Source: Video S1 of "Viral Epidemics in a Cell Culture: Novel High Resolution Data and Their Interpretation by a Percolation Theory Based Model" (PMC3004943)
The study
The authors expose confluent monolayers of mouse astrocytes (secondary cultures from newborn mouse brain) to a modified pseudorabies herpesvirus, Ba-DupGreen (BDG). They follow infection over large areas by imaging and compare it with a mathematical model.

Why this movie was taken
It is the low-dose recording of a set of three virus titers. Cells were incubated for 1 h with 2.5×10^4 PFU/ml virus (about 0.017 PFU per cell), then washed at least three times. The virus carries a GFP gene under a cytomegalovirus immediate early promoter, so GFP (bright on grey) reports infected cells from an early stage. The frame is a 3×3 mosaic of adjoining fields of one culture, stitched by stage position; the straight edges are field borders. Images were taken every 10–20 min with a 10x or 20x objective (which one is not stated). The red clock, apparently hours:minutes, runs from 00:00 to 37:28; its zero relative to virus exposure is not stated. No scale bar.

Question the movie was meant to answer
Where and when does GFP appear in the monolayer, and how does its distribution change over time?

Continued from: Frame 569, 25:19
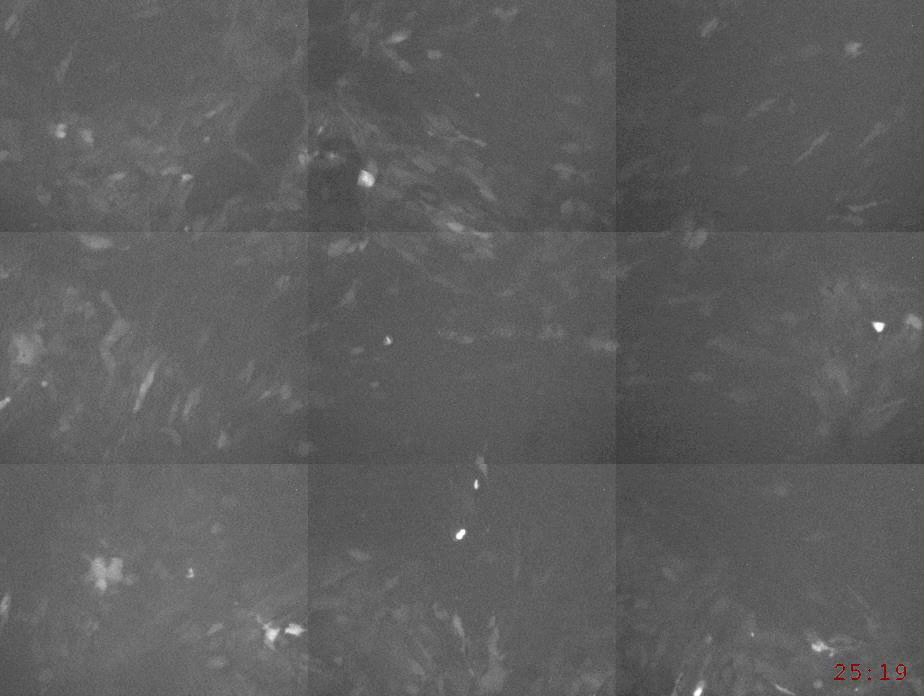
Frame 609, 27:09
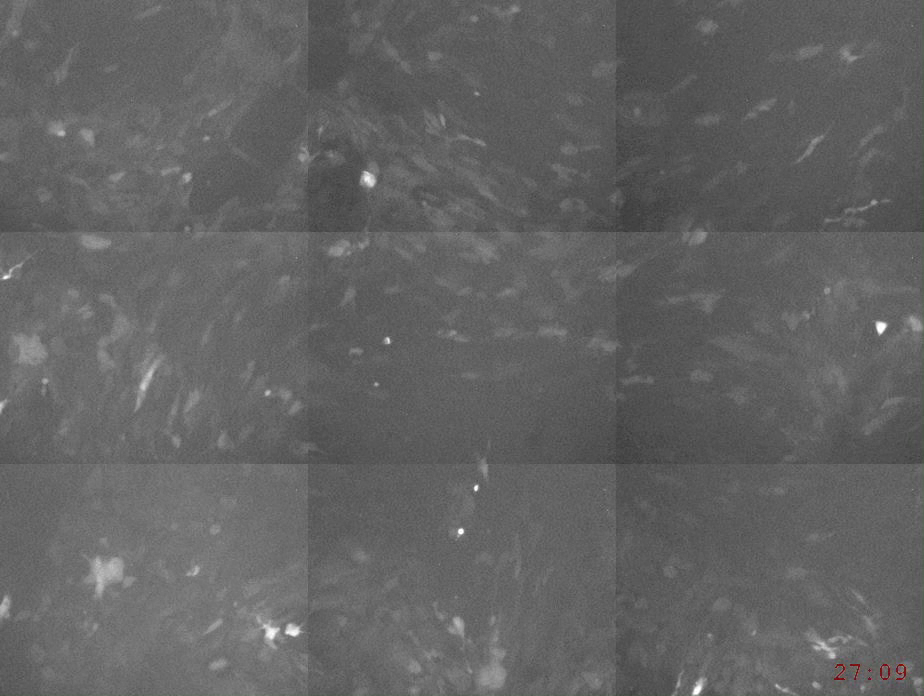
The second generation of infections keeps maturing while cells near the upper cluster continue to be lost. Elongated astrocytes gradually strengthen in place across the upper-right field and in the upper half of the central field, where a loose row becomes clearer, and more positives fill in toward the middle-right focus. The lower half of the central field stays largely dark around the small central cell, so that early infection still has no clear halo of its own. Exposure to progeny, or readiness to report, is probably uneven.

At the lower edge of the upper cluster, a bright, elongated astrocyte persists to 26:03, narrows to a thin streak by 26:25 and is gone by 26:47. It lies where the first outlying cell began to report at about 15:35, and if it is that cell, it lasted about eleven hours as a reporter. Above it, another compacts and brightens by 26:03, then vanishes by 26:25. Both fit retraction followed by detachment or rapid lysis, so some cells are lost without passing through a visible sphere. The larger lower-middle body also shrinks to a small round remnant, probably late collapse or fragmentation.

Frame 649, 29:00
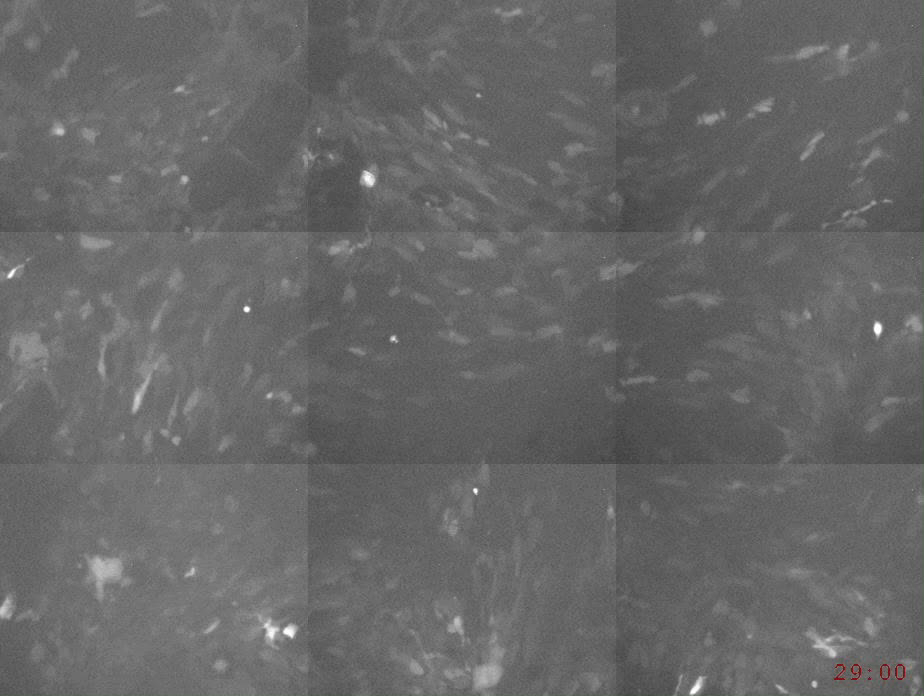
The second generation of infected astrocytes is now maturing, and at least one is probably already rounding up. In the sheet beyond the middle-left focus, a faint, slender cell becomes a bright short streak by 27:54 and a small, intense sphere by 28:16, still in place at 29:00. Contraction would concentrate its existing GFP, but its summed signal also rises, so continued GFP accumulation or a rounded cell settling there may contribute.

Meanwhile, astrocytes across the upper-right field and upper half of the central field brighten gradually in place, consistent with continued viral gene expression. The one small, faint body that had long lain near the central cell is now a bright point, and it is gone by 27:53, so the nearest candidate for that cell's progeny is lost. A few faint positives reach below the central cell, but they look like the wider wave extending rather than a halo.

The beaded lower-middle cell's round remnant is gone by 27:31, probably detached or lysed. Dim, broad cells then become clearer around its former site, so I should soften the view that it failed to transmit: its neighbours may have been infected but slow to report, though progeny from the nearby focus could also have reached them.

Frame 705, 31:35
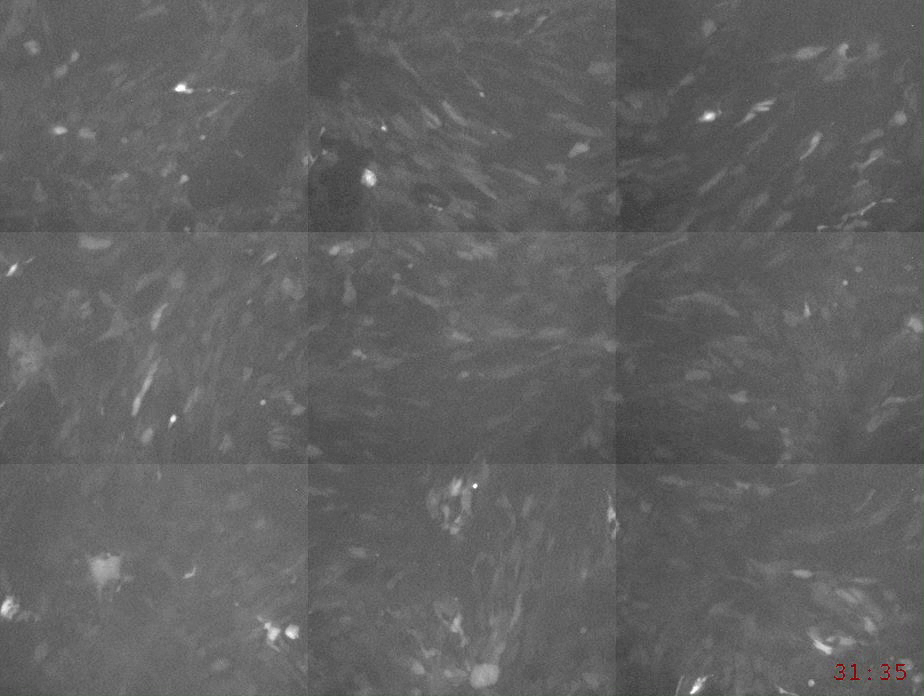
Second-generation astrocytes are now dying in many places, so the infection cycle is repeating within the newly infected sheet. Beyond the middle-left focus, the small sphere seen at 29:00 is gone by 29:22, only about three hours after the cell became visible. At the border between the central and middle-right fields, an elongated cell narrows to a bright streak by 29:22 and is gone by 29:44. Others narrow or round and vanish in the upper central field and beside the middle-left focus by 30:50, and in the lower-left field by 31:35. Contraction probably concentrates their GFP before they detach or lyse.

Two early infections also end. The small central cell rearranges into a ring and then two halves by 29:44 and vanishes by 30:06. Its summed GFP holds almost steady until then, which fits abrupt detachment or lysis better than slow leakage, and it leaves no clear halo. The middle-right remnant rounds into a small sphere by 30:28, shifts slightly and is gone by 30:50, as expected for detachment.

Around the beaded lower-middle cell's former site, by contrast, neighbours brighten into a compact cluster. That strengthens the case for delayed local transmission, although their source remains uncertain. In the upper-left field, a cell whose body and beaded process emerge from about 29:00 brightens severalfold, a sign of strong GFP accumulation as much as of any retraction.

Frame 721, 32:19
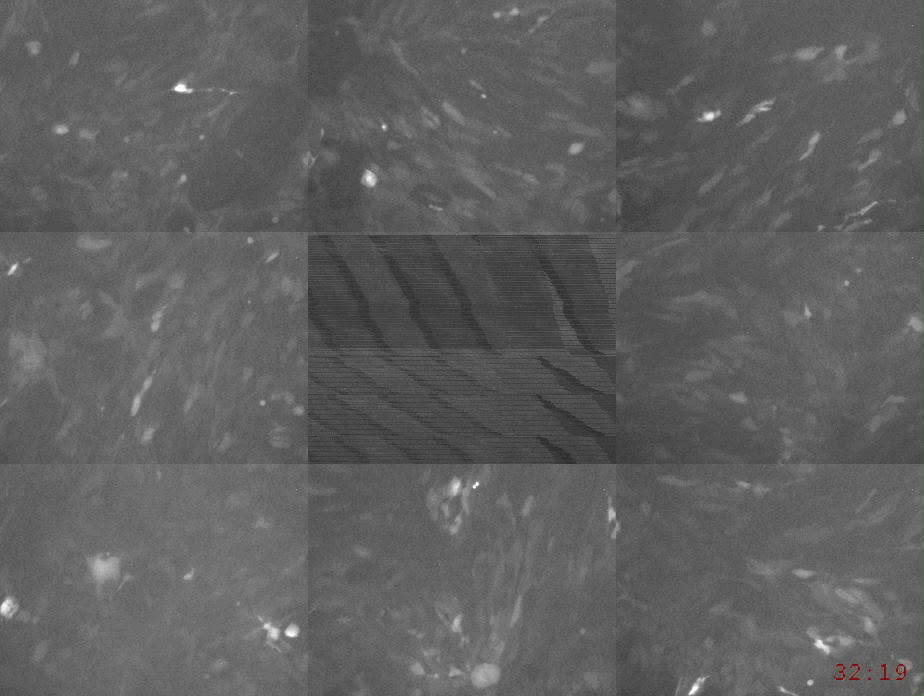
Infection goes on removing individual second-generation cells while others are still filling with GFP. In the sheet beyond the middle-left focus, a small, bright body that is still slightly drawn out at 31:35 becomes a smooth sphere by 31:57 and is gone by 32:19. This repeats the rounding-then-loss sequence, probably failing adhesion followed by detachment, though lysis between images could look alike. Nearby, the long, bright astrocyte pinches into unequal swellings along its length, which suggests its cytoskeleton is failing while its ends remain anchored.

In the compact lower-middle cluster, the uppermost cell brightens by about 40% in place, so viral gene expression continues there. The single tiny, intense body beside it shows two lobes again. It has switched between one-lobed and two-lobed outlines since about 29:20, so it is probably a loose, two-part remnant turning in place rather than a cell fragmenting now. The upper-left cell keeps its beaded process and goes on brightening.

The central field's image is corrupted at 32:19, so its missing cells say nothing about death or spread there.

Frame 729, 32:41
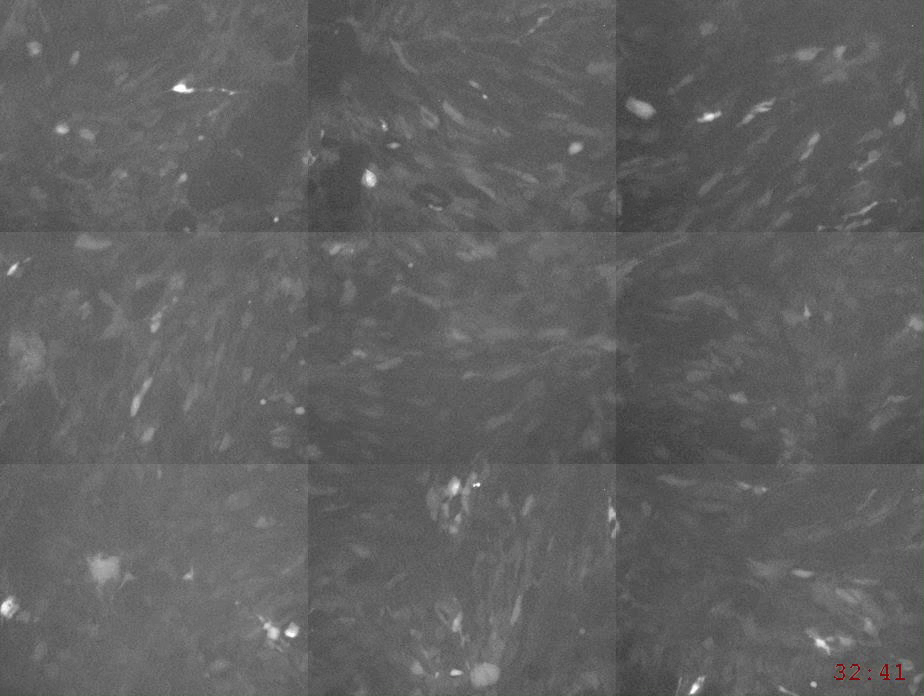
Infected astrocytes keep collapsing, and the recovered central field shows its second-generation infections still in place. At the inner edge of the upper-right field, a broad, dim GFP-positive cell that has begun to condense contracts within 22 minutes into a compact, much brighter oval. Its peak brightness more than doubles from 31:57 while its summed signal rises only about half as much again or a little more, so lost adhesion and cortical contraction probably pile existing GFP into a thicker body, with some further gain that contraction alone does not explain. A small body beside the large round one at the bottom of the lower-middle field brightens and becomes sharper, perhaps for the same reason.

Near the top edge of the upper-middle field, two small, bright bodies are gone, consistent with detachment or lysis, though loose fragments could simply drift away.

In the central field, faint elongated astrocytes still occupy mainly the upper and middle parts, and only weak positives lie below, so the vanished central cell has left no clear focus. The two-lobed remnant in the lower-middle cluster persists, its lobes still close together.

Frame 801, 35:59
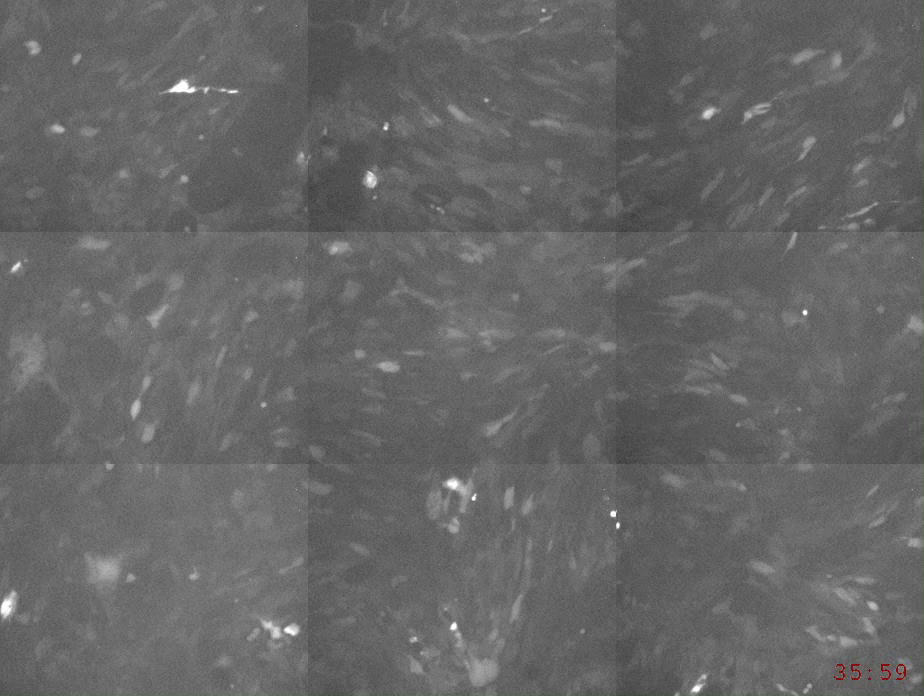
Infection is still completing its cycle in second-generation astrocytes, while GFP slowly builds in others. The upper-right cell that contracted by 32:41 rounds into a bright sphere by 33:03 and is gone by 33:25, so its collapse took little more than an hour from the first condensation. That supports contraction followed by detachment, though lysis could look alike. A compact cell in the upper-middle field also vanishes by 33:25, and the sharpened body at the bottom of the lower-middle field by 33:47. A bright body in the lower-right field, at the site of an early founder, is gone by 34:53.

Other cells collapse in place. The drawn-out body between the lower-middle and lower-right fields has two touching parts, which contract one after the other into two small spheres, so they are more likely two neighbouring cells than fragments of one. The swollen astrocyte beyond the middle-left focus now looks like two bodies joined end to end. The upper-left cell with the beaded process stays anchored, and both its body and its process grow brighter, which points to continued GFP accumulation more than to collapse.

In the central field, elongated cells strengthen over hours, including some in the formerly dark lower half. This pace fits continuing viral gene expression, although one cell on the left also becomes more compact, which would concentrate its GFP.

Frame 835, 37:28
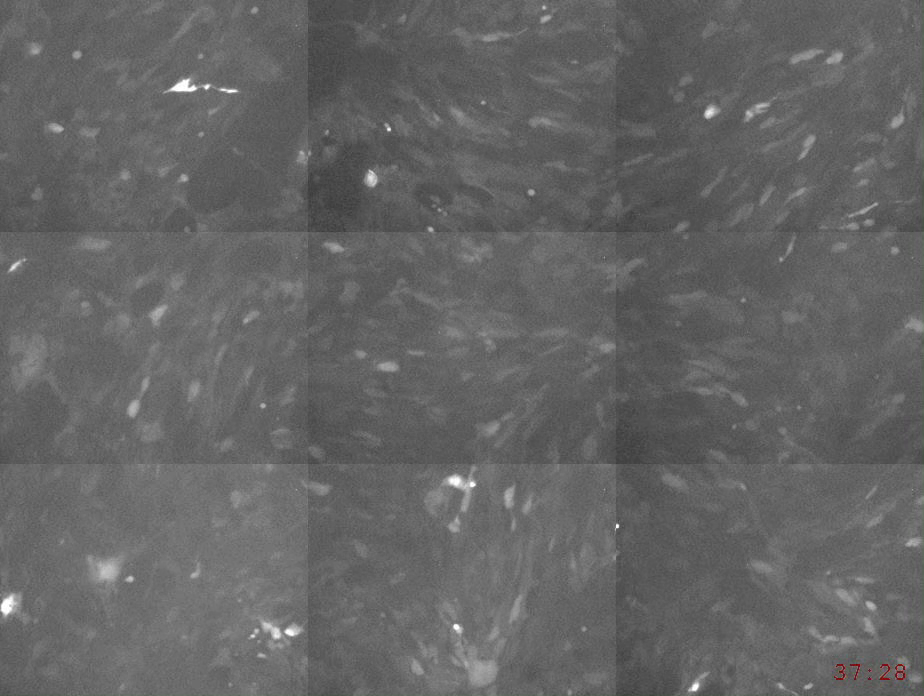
Infection ends the recording as a patchwork across all nine fields: dying cells, older foci and many weakly reporting astrocytes lie side by side. GFP hardly extends further in these 90 minutes, as expected when reporting takes hours, while cell loss is quicker. The small, intense sphere in the middle-right field and the larger of the two spheres at the border of the lower-right field both vanish between 36:21 and 36:43. The smaller one stays, which supports two rounded cells that detach independently. In the upper-middle field, a short, dim cell has become a compact, round body by 37:28, probably entering the same sequence.

The upper-left cell with the beaded process remains anchored, and its body and process continue to brighten and fill out, so it looks like an infected astrocyte still making GFP rather than one about to detach. Overall, scattered founders produced uneven local foci, then widespread secondary infections, which fits contact or short-range transfer plus dispersal through the medium better than one advancing front, though GFP cannot trace each virus's source.

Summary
BDG delivers its genome to the astrocyte nucleus, where the immediate early promoter drives GFP before, as known from other work, progeny are released. At 00:00 only a few patches are barely above background; by 02:48 about eight or nine scattered founders report, and they brighten over hours. From about 07:30 to 14:09, dim neighbours appear around several founders, consistent with contact or short-range transfer of progeny. A first outlying cell reports from about 15:35, and from about 17:00 more astrocytes begin reporting in place beyond the foci, with GFP-negative cells between them. By 25:19 this second generation is scattered over much of the sheet, and by 31:35 weakly positive cells occupy all nine fields.

Infected cells meanwhile retract, round up and vanish: one small positive by 08:49, founders from about 15:00, and probable second-generation cells from 26:47, with many lost after 29:00. The upper-right cell passed from first condensation to loss in little more than an hour. Most of the late brightening fits contraction, because summed GFP usually changes much less than peak brightness. Failing adhesion and detachment probably explain the losses, though lysis could look alike. New reporting takes hours, so the sheet ends as a patchwork of infection stages.

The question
GFP first appears in a few widely separated astrocytes (clear by 02:48), then in separate, uneven foci (about 08:00 to 14:09), then in scattered cells beyond them (from about 15:35, widespread by 25:19), and finally across all nine fields (31:35 to 37:28). The movie answers where and when clearly, at this dose and for GFP above detection. It shows that infection does not advance as one front; the authors' own annotated map of this culture also marks outlying cells as new foci from about 19:00.

It answers how the pattern arises only partly. Scattered secondary cells favour dispersal through the medium alongside local transfer, but hidden slow reporters, unknown virus sources and the unstated clock zero remain. Faint counts are also limited by background and field-to-field brightness.

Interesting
1. Founders transmit unequally. The central cell vanished by 30:06 without a clear halo, while other foci grew large. Some astrocytes may express GFP yet make few progeny; in single human keratinocytes, progeny of the related HSV-1 span three orders of magnitude (PMC12455958). Moderately sure of the difference, unsure of the cause; test with a late-gene reporter and progeny measurements from single cells.

2. Dark patches persist inside the infected sheet, and they differ in history. The smooth-edged ones in the upper-left field never report, and could be cell-free gaps, resistant cells or cells protected by interferon. The one beside the long-lived bright body was GFP-positive around 15:56 to 18:05 and then emptied, so it is probably a cleared core of dead or detached cells. Sure of both histories, unsure what the patches contain; test with phase contrast, a nuclear stain, interferon-response staining and receptor blockade.

3. Infected cells disappear in different ways and after very different times. Most round or narrow and vanish abruptly, as at 20:58 to 21:41 and in the central cell, whose summed GFP held steady until it was lost; the middle-left founder instead dims gradually (14:51 to 15:56). A slender second-generation cell was lost about three hours after it became visible, while the central cell reported for about thirty. This could separate detachment from membrane leakage, and reporting from death. Fairly sure of the patterns, unsure of the mechanisms; test with a membrane-impermeant dye, caspase reporter, focus stacks and faster imaging.

